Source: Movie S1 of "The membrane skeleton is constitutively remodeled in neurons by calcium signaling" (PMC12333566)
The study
The authors use live-cell super-resolution imaging of cultured hippocampal neurons to study the membrane-associated periodic skeleton (MPS). In earlier work this was described as actin rings spaced about 180–190 nm apart along axons and connected by spectrin tetramers. They ask how stable it is and what regulates it.

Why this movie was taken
It belongs to the basic description of the MPS in unstimulated neurons. The cells are mouse hippocampal neurons at 15 days in vitro, with Cre-induced knock-in of mNeonGreen at the C-terminus of endogenous βII-spectrin. The signal, shown in white on black, reports βII-spectrin; its C-terminus lies midway between neighbouring actin rings. Imaging is lattice SIM with Sparse-SIM deconvolution, one image every 15 s. No clock or scale bar is visible in the frames supplied; some file frames are repeated. The authors added text and coloured lines. The file opens on a stretch of axon; a later part shows an enlarged region above a row of boxed stills, with intensity profiles under them.

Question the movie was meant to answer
How does the periodic βII-spectrin signal along the axon behave over time in unstimulated neurons?

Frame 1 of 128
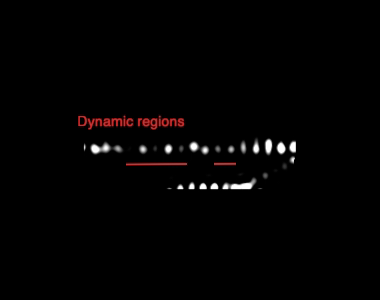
The axon's plasma membrane is supported from inside by the MPS, in which actin rings run around the shaft and spectrin tetramers span the gaps between them. Each tetramer pairs two αII/βII heterodimers head to head. The β subunits bind actin at their N-termini, so their C-termini meet near mid-tetramer. Each mNeonGreen spot therefore marks a pool of spectrin centres between two unlabelled actin rings. In earlier work this lattice was linked to mechanical support and to the organisation of membrane proteins, and was often treated as long-lived. Imaging the endogenous protein every 15 s tests whether each repeat persists in a resting neuron.

At the outset the axon holds a largely ordered lattice, with evenly spaced spots along most of the shaft, but its repeats are unequally filled. Toward one end they are bright and stretched across the axon's width, whereas in the longer marked stretch strong and faint repeats alternate and one expected position is almost empty. At the other end neighbouring spots partly merge. A second neurite nearby also carries periodic spectrin.

The faint sites may hold fewer tetramers, perhaps during assembly or loss, though deconvolution can exaggerate such differences. The authors' "dynamic" label anticipates change that one frame cannot show.

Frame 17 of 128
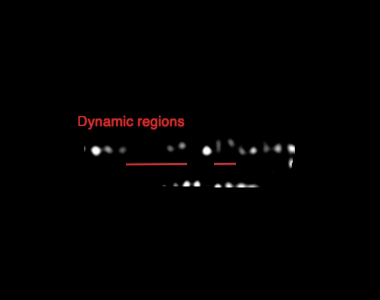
The axon's spectrin lattice is being lost and rebuilt locally, while some repeats hold their place. In the longer marked stretch, the strong βII-spectrin sites weaken early, and after about 105 s the middle is empty. Two images later five sites stand again near their old positions, but they are gone by the next image, and the stretch ends with several empty repeats and two dim ones toward one end. The shorter stretch also loses its signal, regains an even row at about 195 s, and by now its spots are weaker and displaced sideways. A bright repeat just beside it stays throughout, while that repeat's other neighbour rises and falls and is now gone.

That persistence argues against bleaching or a uniform focus change as the whole explanation. The shorter stretch recovers with little change elsewhere, which is good evidence for local rebinding. The longer stretch's brief recovery is weaker, because the rest of the axon and the second neurite brighten in that same image and dim in the next. Tetramers are probably detaching and rebinding locally, perhaps guided by surviving actin rings, which cannot be seen here. At 15 s per image, this spans about four minutes.

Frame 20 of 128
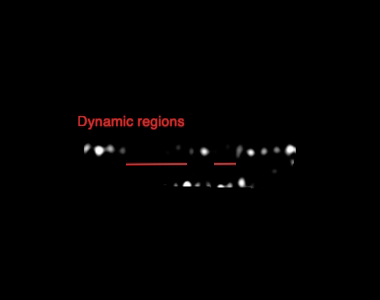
The axon fails to hold the spectrin it had regained in the shorter marked stretch. Its two displaced spots drop to one faint repeat in the next image, then the stretch is empty, with only a trace at the end. The even row seen earlier therefore lasted about a minute from its return to its loss, so the lattice did re-form there but did not persist. The longer stretch also loses most of its last two repeats.

Between the two stretches, the bright repeat persists, and the neighbour that had vanished returns faintly and stays for three images, so its loss was reversible. Beyond the short stretch, partly merged repeats resolve into a more regular, though unequally bright, row.

Such opposite changes within a few repeats suggest local control of spectrin binding. Tetramers probably bind weakly where actin rings or membrane anchors are incomplete, and remain where both are intact. At 15 s per image this takes roughly 45 s; local focus shifts or deconvolution thresholding of dim sites could make the losses look more complete than they are.

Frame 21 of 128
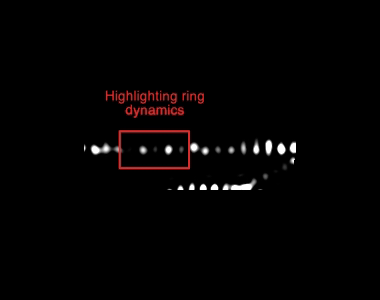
The axon has not rebuilt its lattice in one step: this arrangement matches the opening one, so the authors have almost certainly returned to the start to follow the longer stretch, now boxed. The sudden return of spectrin in both neurites is therefore not reassembly.

The comparison does show the net change. At the start the boxed axon carries two strong βII-spectrin repeats, with a faint one between them, another beyond, and a nearly empty site on the other side; by the end of the first pass only dim remnants at one edge remained. The faint sites sit about one period from their strong neighbours, so even sparsely filled positions keep the register, probably because tetramers there still bind ordered actin rings.

Many repeats outside the box, including in the second neurite, also ended dimmer or less regular. Bleaching or focus drift may thus add to the loss, although persistent bright repeats and reversible local changes still favour local turnover.

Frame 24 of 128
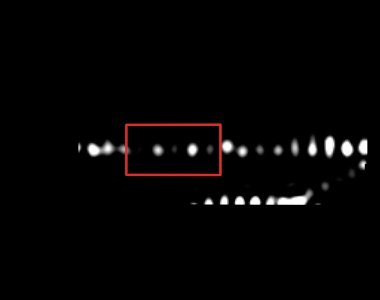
The axon's lattice does not change over this interval. The authors are enlarging the same opening image, so the wider gaps between βII-spectrin sites are magnification, not stretching of the tetramers. Every spacing grows by the same factor in both neurites, and the strong, faint and nearly empty sites keep their relative brightness, so no time can be assigned to this step.

The larger view does show how unevenly the axon fills its lattice. In the boxed stretch spectrin forms compact spots, whereas several repeats farther along extend across the shaft. The compact sites probably hold tetramers around only part of the circumference, or lie where the axon is thinner; the membrane is unlabelled, so these cannot be separated. If they are partial rings, fewer tetramers would need to detach to empty them, which could help explain why this stretch lost its signal in the first pass.

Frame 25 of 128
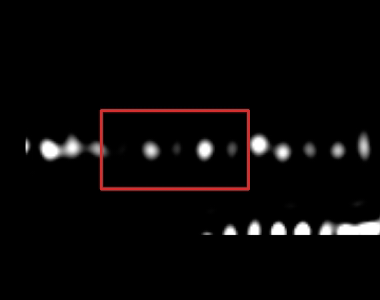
The axon's lattice is still held at the opening time point: only the magnification has increased. Both neurites enlarge together, and every βII-spectrin site keeps its relative brightness, so no binding or loss can be read from this step.

The enlargement does strengthen the earlier point about register. Through the boxed stretch, strong and faint sites follow one another at nearly equal intervals, and even the almost empty site carries a trace about one period from its neighbours. A few remaining tetramers there probably still span correctly spaced actin rings, which would leave a template for refilling, though actin is unlabelled.

Just beyond the box, two bright repeats sit slightly closer along the axon and are offset sideways from each other. Spectrin may occupy different parts of the circumference at these two sites, or the membrane may bend locally; a single projected image cannot separate these.

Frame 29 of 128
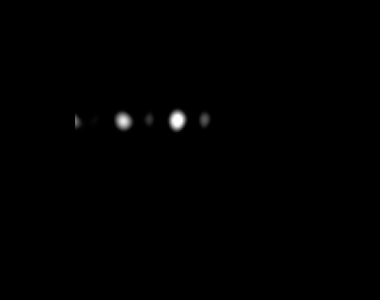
The axon's lattice has not changed. The authors have cut away everything outside the boxed stretch, so the simultaneous disappearance of the flanking repeats and the second neurite is editing, not spectrin loss. The βII-spectrin sites that remain keep their relative brightness and spacing, and the half-repeat at one edge is a cropped neighbour.

This short stretch suggests what limits filling. Neighbouring spectrin gaps should share an actin ring, so the faint site between the two strong repeats is probably bordered by rings that already anchor tetramers on their other sides. Its low signal may therefore reflect few bound tetramers more than missing rings, which would qualify my earlier emphasis on incomplete actin. Actin is unlabelled, however, and rings could be occupied on only part of the circumference.

With the flanking repeats removed, later dimming here will be harder to separate from bleaching or focus drift; opposite changes between neighbouring sites will be the more telling evidence.

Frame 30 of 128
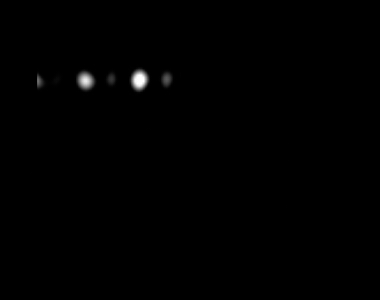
The axon's lattice is unchanged. The whole cropped stretch has been moved as a unit, with every βII-spectrin site keeping its brightness, shape and distance from its neighbours, so this is the authors' layout and not spectrin sliding along the shaft or the axon moving. It is still the opening time point.

This arrangement is the baseline for what follows: two well-filled repeats, a sparse one between them, another sparse one beyond, and a nearly empty site on the other side. The intervals differ only slightly, within what spectrin's flexibility or position error could produce, so filling varies far more than spacing. The strongest repeat is saturated at its centre, so it could lose some tetramers before looking dimmer, whereas the sparse sites would show a small gain or loss sooner. An early change confined to the faint sites would therefore not prove that they turn over faster.

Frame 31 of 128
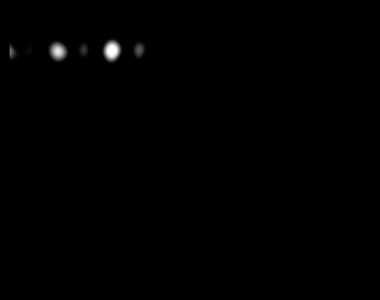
The axon's lattice still has not changed: the cropped stretch has moved again as one piece, with each βII-spectrin site keeping its brightness, shape and spacing, so this is still layout at the opening time point.

The nearly empty site does hold a little spectrin, a thin, slanted trace about one period from the strong repeat and reaching toward the cropped neighbour. It is probably a few tetramers on one part of the circumference, though at this level it could be deconvolution residue. The gaps between the other sites are almost black, but that does not mean the axon lacks unbound spectrin. Fast-diffusing molecules would blur into a weak haze that this processing tends to suppress. A later loss here would therefore show spectrin leaving the ordered lattice, without showing whether it diffuses away, stays nearby unbound or is degraded.

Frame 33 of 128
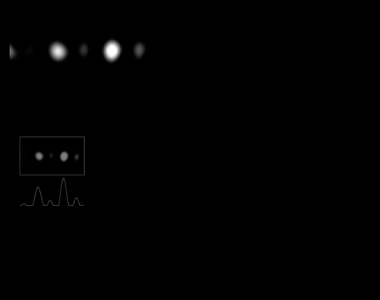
The axon's lattice is unchanged: every βII-spectrin site above keeps its brightness and position, and the spectrin that seems to emerge below is only the authors' still of the same opening moment fading in with its intensity profile.

The profile puts rough numbers on the baseline. It has five peaks. The weaker strong repeat reaches about two-thirds of the tallest, the two sparse sites about a fifth to a third, and the nearly empty site under a tenth, yet the intervals differ by only about 10–15%. Tetramer occupancy thus probably varies at least severalfold while the register holds, as expected if spectrin length and actin ring positions set spacing independently of how many tetramers bind. Deconvolution may exaggerate the height differences, and the flat zero between peaks does not exclude unbound spectrin.

The tallest peak is rounded rather than clipped, so the saturation I noted probably lies in the display, and the profiles should reveal early losses there.

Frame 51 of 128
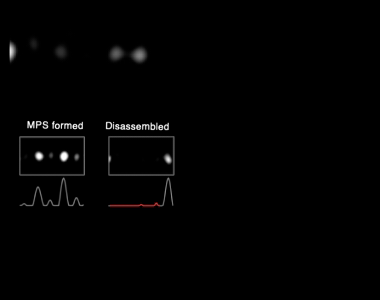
The boxed stretch of axon loses nearly all of its ordered βII-spectrin, then starts to regain some. This enlarged sequence replays the first pass image by image, so the stretch empties at about 105 s and the latest image is at about 120 s; the held images between them add no time. Both strong repeats dim early, but much of the axon and the second neurite also dim in that first step, so part of it may be focus or display. The sites then shift sideways unevenly and the last one fades to about a fifth of its opening level.

Next the middle empties, matching the authors' "Disassembled" still, while the last site rebounds above its opening level and the cropped neighbour brightens. The rest of the axon and the second neurite hold steady or brighten in that step, so bleaching or uniform defocus cannot explain the loss; local membrane tilting might.

In the latest image spectrin is back near both formerly strong positions, still far dimmer, with the sparse site between them empty. The old register suggests that tetramers rebind surviving anchors, probably ordered actin, and reversible detachment fits this better than proteolysis alone. The profiles seem to be scaled separately, so peak heights cannot measure loss between stills.

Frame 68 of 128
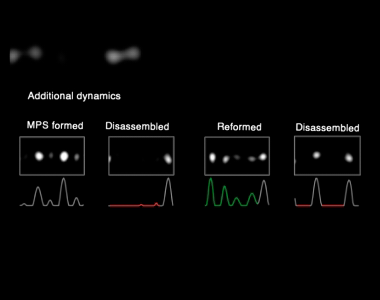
The boxed stretch of axon rebuilds its βII-spectrin row for a single image, then loses it again. At about 135 s spectrin refills five positions ("Reformed") close to the opening register, including the sparse middle site, but with a different filling pattern: the formerly nearly empty position becomes the brightest, while the previously strongest repeat returns only weakly. The authors hold this image on screen, which makes it look longer-lived than the 15–30 s it lasted.

In the whole-axon view of that moment, the rest of the axon and the second neurite also brighten, then dim in the next image, so a focus or reconstruction change probably boosts both the recovery and its loss. It cannot explain the change in rank or the dimming of the cropped neighbour, so some tetramers probably did rebind to a conserved scaffold, with occupancy set afresh at each site.

After that loss only two clear spots and an edge trace remain at about 180 s ("Disassembled"), one of them displaced between the last two former positions. In the latest image spectrin returns unevenly: the nearly empty position refills partly, and two spots near the far end sit closer than a normal period and partly merge. This is probably incomplete reassembly, and it argues against irreversible proteolysis or bleaching as the whole explanation.

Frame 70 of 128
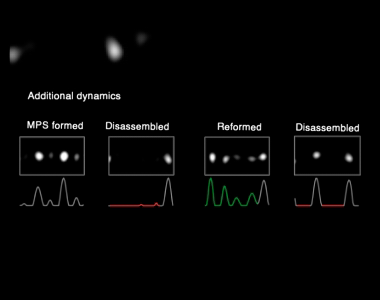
The axon's latest spectrin refilling fails at one end of the stretch and rearranges at the other. The formerly nearly empty position loses its regained βII-spectrin in a single step, as the cropped neighbour brightens. The merged pair at the far end becomes one tapered spot, then separates into a strong, slanted spot and a faint one about a normal period apart, both displaced sideways. The middle positions stay essentially empty throughout, so the partial refilling I noted did not mature into a lattice.

In the second step the neighbour dims while the far end strengthens, so bleaching or uniform defocus cannot explain these changes. Tetramers are probably binding too sparsely to hold, with small groups attaching at different points around the circumference. The sideways shift could equally come from membrane bending or tilting, and dim, merging spots are where deconvolution is least reliable. The return to normal spacing hints that ordered anchors persist, but two spots are weak evidence.

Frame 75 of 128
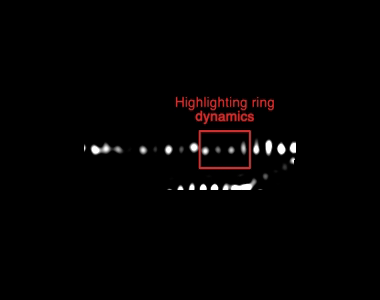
The longer axon stretch ends its sequence without rebuilding a lattice. Its far pair first reverses in strength, the faint βII-spectrin site brightening as its slanted partner dims; both then dim a little while a trace appears near the cropped neighbour. Next every site in the stretch drops together, the neighbour included, and afterwards only the neighbour partly recovers, beside one faint far site. The opposite changes fit local rebinding of small tetramer groups. At the shared drop, the near end of the axon and the second neurite brighten in the whole-axon view, so a uniform focus change is unlikely; local tilting of the shaft, or detachment from several sites at once, could explain it.

The full row in the current image is not reassembly: the authors have returned to the opening moment to follow the shorter stretch. Its four repeats sit in register but are unequally filled, the last one reaching farther across the shaft. The first boxed site is the bright repeat that persisted in the first pass, and so provides a useful internal control: while it holds and the others empty, bleaching or uniform defocus is unlikely. The repeat just outside the box is the one that rose and fell, vanished and came back faintly.

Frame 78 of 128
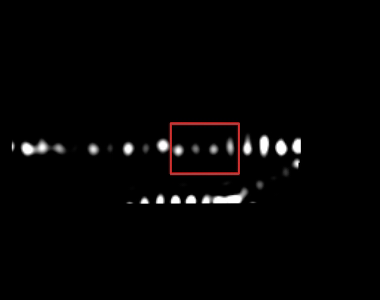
The axon's lattice has not changed. The authors are again enlarging the opening image, and because both neurites grow by the same factor and every βII-spectrin site keeps its relative brightness, no binding or loss can be read here.

The larger view bears on the offset pair I noted earlier, which straddles the edge of this box: the bright repeat just outside, which later faded in the first pass, and the first repeat inside, which persisted. Measured along their slant, they lie almost a normal period apart. The tetramers there are therefore probably not compressed. Spectrin more likely occupies different sides of the shaft, or the membrane bends locally. These two start out similarly bright and have opposite fates, so opening brightness did not predict which repeat would last.

One caution about the first boxed site as a control: it is at the top of this display's range, so it could gain spectrin without looking brighter, whereas the two dimmer middle sites would show a modest change at once. Recovery, or opposite changes among the boxed sites, would be stronger evidence for local turnover.

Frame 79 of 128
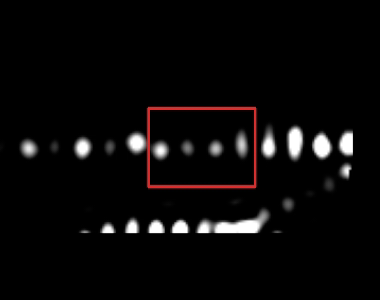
The axon's lattice has not changed. The authors are still enlarging the opening image, both neurites scale together, and every βII-spectrin site keeps its relative brightness, so no time can be assigned to this step.

The larger view shows that the boxed stretch lies at a transition in how the axon fills its lattice. Its first three sites are compact, about half a period wide at half their peak, whereas the last is about 0.7 period wide (roughly 135 nm if one period is 190 nm), more like the brighter repeats beyond it. The four sites nevertheless sit at intervals that differ by only about 10%. Spectrin therefore probably covers more of the circumference toward the well-filled side, while ring spacing stays the same; a wider or differently tilted shaft could look similar. If dense neighbours stabilise a repeat, the broad last site should outlast the compact ones, which a replay of the first pass at this scale can test.

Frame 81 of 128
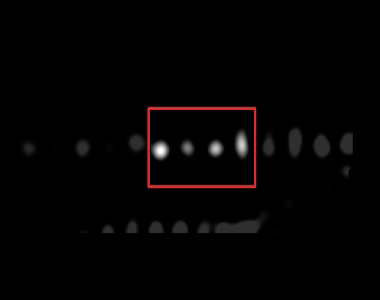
The axon's lattice has not changed. The authors are fading out everything around the boxed stretch, so the simultaneous dimming of the flanking repeats and the second neurite is editing, not spectrin loss. The four boxed βII-spectrin sites keep the same brightness, position, shape and rank; they only stand out more against darker surroundings, so no tetramers have been gained or lost.

The fade shows that the bright repeat beside the box and the dense ones beyond are saturated, because they become nearly flat patches, so differences in their spectrin content were already hidden. The first boxed site, the repeat that persisted in the first pass, stays in view and can still be compared with its neighbours. Opposite changes among the four sites remain the best test of local turnover.

The second site is the weakest, between two better-filled ones. As in the longer stretch, its bordering actin rings probably exist and anchor tetramers on their far sides, so sparse binding more than missing rings may explain its low signal.

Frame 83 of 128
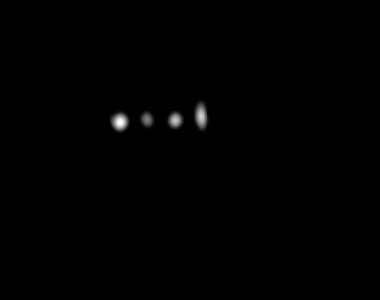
The axon's lattice has not changed. The authors have isolated the boxed stretch and moved it as one piece, with all four βII-spectrin sites keeping their brightness, shape and nearly equal spacing, so this is still the opening time point and no spectrin has slid along the shaft.

This baseline also shows that peak brightness is a poor guide to how much spectrin a repeat holds. The broad last site is dimmer at its centre than the compact first one but extends about one and a half times as far across the shaft, so their total signals look roughly similar. The last repeat probably holds a comparable number of tetramers spread over more of the circumference, though the first site's bright centre may be clipped and deconvolution does not keep intensity strictly proportional to protein. If that spread narrows later, the repeat could lose tetramers with little drop in its peak.

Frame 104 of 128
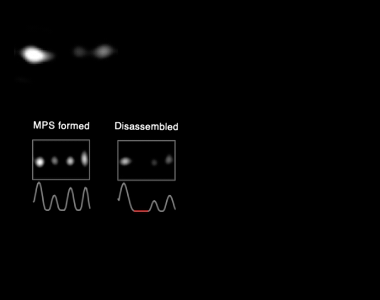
The boxed axon stretch loses spectrin site by site, and one position empties completely. This sequence again replays the first pass. All four βII-spectrin sites dim in the first 15 s, along with much of the rest of the axon. The first site soon recovers and the third partly does, but the weakest, the second, keeps fading and is gone after about 60 s ("Disassembled"). The two beyond it stay dim but close to their original positions, and the broad last site shortens across the shaft, probably losing tetramers from part of its circumference. The compact first site remains the brightest, so this stretch does not support my idea that broad repeats outlast compact ones. The emptied position shows a faint trace in the next two images, so a few tetramers may come and go there.

In the latest image, at about 105 s, the first site brightens strongly, with its peak about a third of a period toward the gap and a tail reaching the empty position. The far sites barely move, but in the whole-axon view the repeat on the first site's other side has shifted the same way, so a short piece of shaft probably moved or bent. Out-of-register binding, or two poorly resolved groups merging, could add to it. This is not yet a restored repeat.

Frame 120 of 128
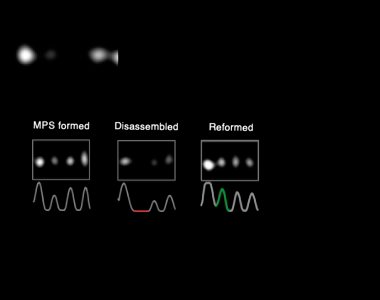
The boxed axon stretch refills its empty βII-spectrin position, restoring a four-repeat row, but soon breaks it again. First the bright site settles back near its opening position and loses its tail, so the displaced signal was transient. The second site reappears faintly for two images as the fourth brightens, then disappears for two more while the third nearly goes too. Only then does it return and strengthen, until all four stand at even intervals at about 195 s ("Reformed"), slightly closer together than at the start. The last repeat returns compact, while the third now extends across the shaft. Spacing is thus restored better than filling, as expected if tetramers rebind surviving actin anchors in new numbers.

In the image after the authors' pause, the second site fades while the fourth brightens and the third blends toward it. The second and third then dim, recover partly as elongated spots displaced sideways, and fail: by about 255 s the third position is empty and the second a trace, as the next repeat brightens at the edge. The rest of the axon changed little when the row returned, so bleaching or uniform defocus cannot explain it. Repeats beyond the stretch have drifted slightly toward it, which brings in the edge repeat. The first site remains bright, but its flat-topped profile means losses there could be hidden.

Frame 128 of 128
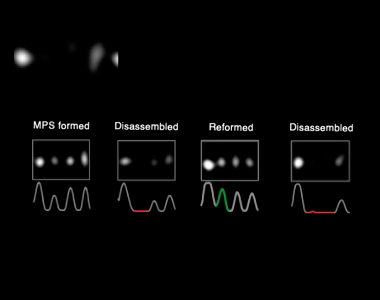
The boxed axon stretch loses its lattice a second time and does not rebuild it before the recording ends, about 285 s after it began. The second site's remaining βII-spectrin drops to a trace in one image while the third stays empty, leaving two adjacent repeats almost blank ("Disassembled"). The fourth dims and slants, but the first stays strong, so bleaching or uniform defocus alone cannot explain the gap. Tetramers have probably detached locally, although saturation may hide losses at the first site.

The surviving first and fourth sites are now about 10% closer than their three opening periods, and the repeats flanking the two marked stretches have also drawn together by about 7%. The shaft has probably bent or tilted here, which could also dim some sites. In the last image a faint, off-axis trace appears two of these shorter periods from the first, and the fourth spreads across the shaft again. Surviving actin anchors probably keep the order, though actin is unlabelled and so faint a trace could be deconvolution residue. The edge repeat nearly vanishes and returns with little axial shift, so movement cannot fully explain its changes.

Across these two selected stretches, this resting axon shows local, repeated loss and partial or full regain of periodic spectrin within minutes, beside more persistent repeats.

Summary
The axon's MPS pairs actin rings with spectrin tetramers, and each mNeonGreen spot marks βII-spectrin C-termini midway between rings. The file holds 20 distinct images, about 285 s at 15 s per image, shown three times: the whole axon (frames 1–20), then the longer stretch enlarged (frames 37–74) and the shorter stretch enlarged (frames 91–128). The later parts are therefore the same events replayed, with pauses, and not further cycles.

At the opening most repeats are in register but unequally filled. The longer stretch empties in its middle by about 105 s (frames 8 and 44), shows five sites again at 135 s for one image (frames 10 and 52), is reduced to two spots and an edge trace at 180 s (frames 13 and 61), and ends sparse after partial refilling. The shorter stretch loses its second site by about 60 s (frames 5 and 95), regains faint signal that fails, stands as four repeats at 195 s (frames 14 and 110), and has two adjacent sites almost blank at 270 s (frames 19 and 121). The bright first site of the shorter box persists throughout. Tetramers probably detach and rebind anchors that survive, but neither step is seen directly.

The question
In this unstimulated axon the periodic βII-spectrin signal is locally dynamic. Individual repeats or short groups disappear and return near the original register, often with different filling, within one to three minutes, while other repeats persist.

The evidence is strongest for the shorter stretch, whose recovery at 195 s happens with little change elsewhere, and for the emptying of the longer stretch at 105 s. It is weaker for the first 15 s and for the longer stretch's reformation at 135 s, because the rest of the axon and the second neurite dim or brighten in the same images. Changes of rank between neighbouring sites still argue against bleaching or uniform defocus alone. The movie answers only partly for axons generally: the stretches were chosen as dynamic, and one axon cannot give a frequency. Spectrin signal alone cannot show whether actin rings also disassemble, and deconvolution may make dim sites look empty. Earlier live imaging of overexpressed βII-spectrin at 10 days in vitro found a mostly static pattern over minutes and almost no recovery 30 min after bleaching (PMC4337613), so age, expression and the regions chosen may matter.

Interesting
1. Spacing is conserved better than filling (frames 25, 52, 110). Actin rings or flanking spectrin may act as a template for refilling. Moderately sure of the pattern, unsure of the template. Test: image βII-spectrin with actin or adducin live, and ask whether rings remain at empty sites.

2. Refilling does not restore each site's earlier level: in the longer stretch the formerly nearly empty position became the brightest, and the strongest returned weakly (frame 52). Occupancy may be set afresh from an exchangeable pool. Fairly sure of the change in rank, unsure of the cause, since it lasts one image and membrane tilt could contribute. Test: photoconvert local spectrin and track old and new molecules, with a membrane marker and 3D imaging.

3. Repeats flanking the two stretches end about 7% closer together, and some repeats narrow, slant or spread across the shaft (frames 20, 104, 119, 128). The shaft may bend or tilt out of focus locally, or tetramers may bind and leave by circumferential sector. Sure of the shortening, low confidence in either cause. Test: 3D single-molecule imaging of rapidly fixed axons, a membrane marker to follow bending, and repeated imaging of fixed axons to measure false fluctuations.

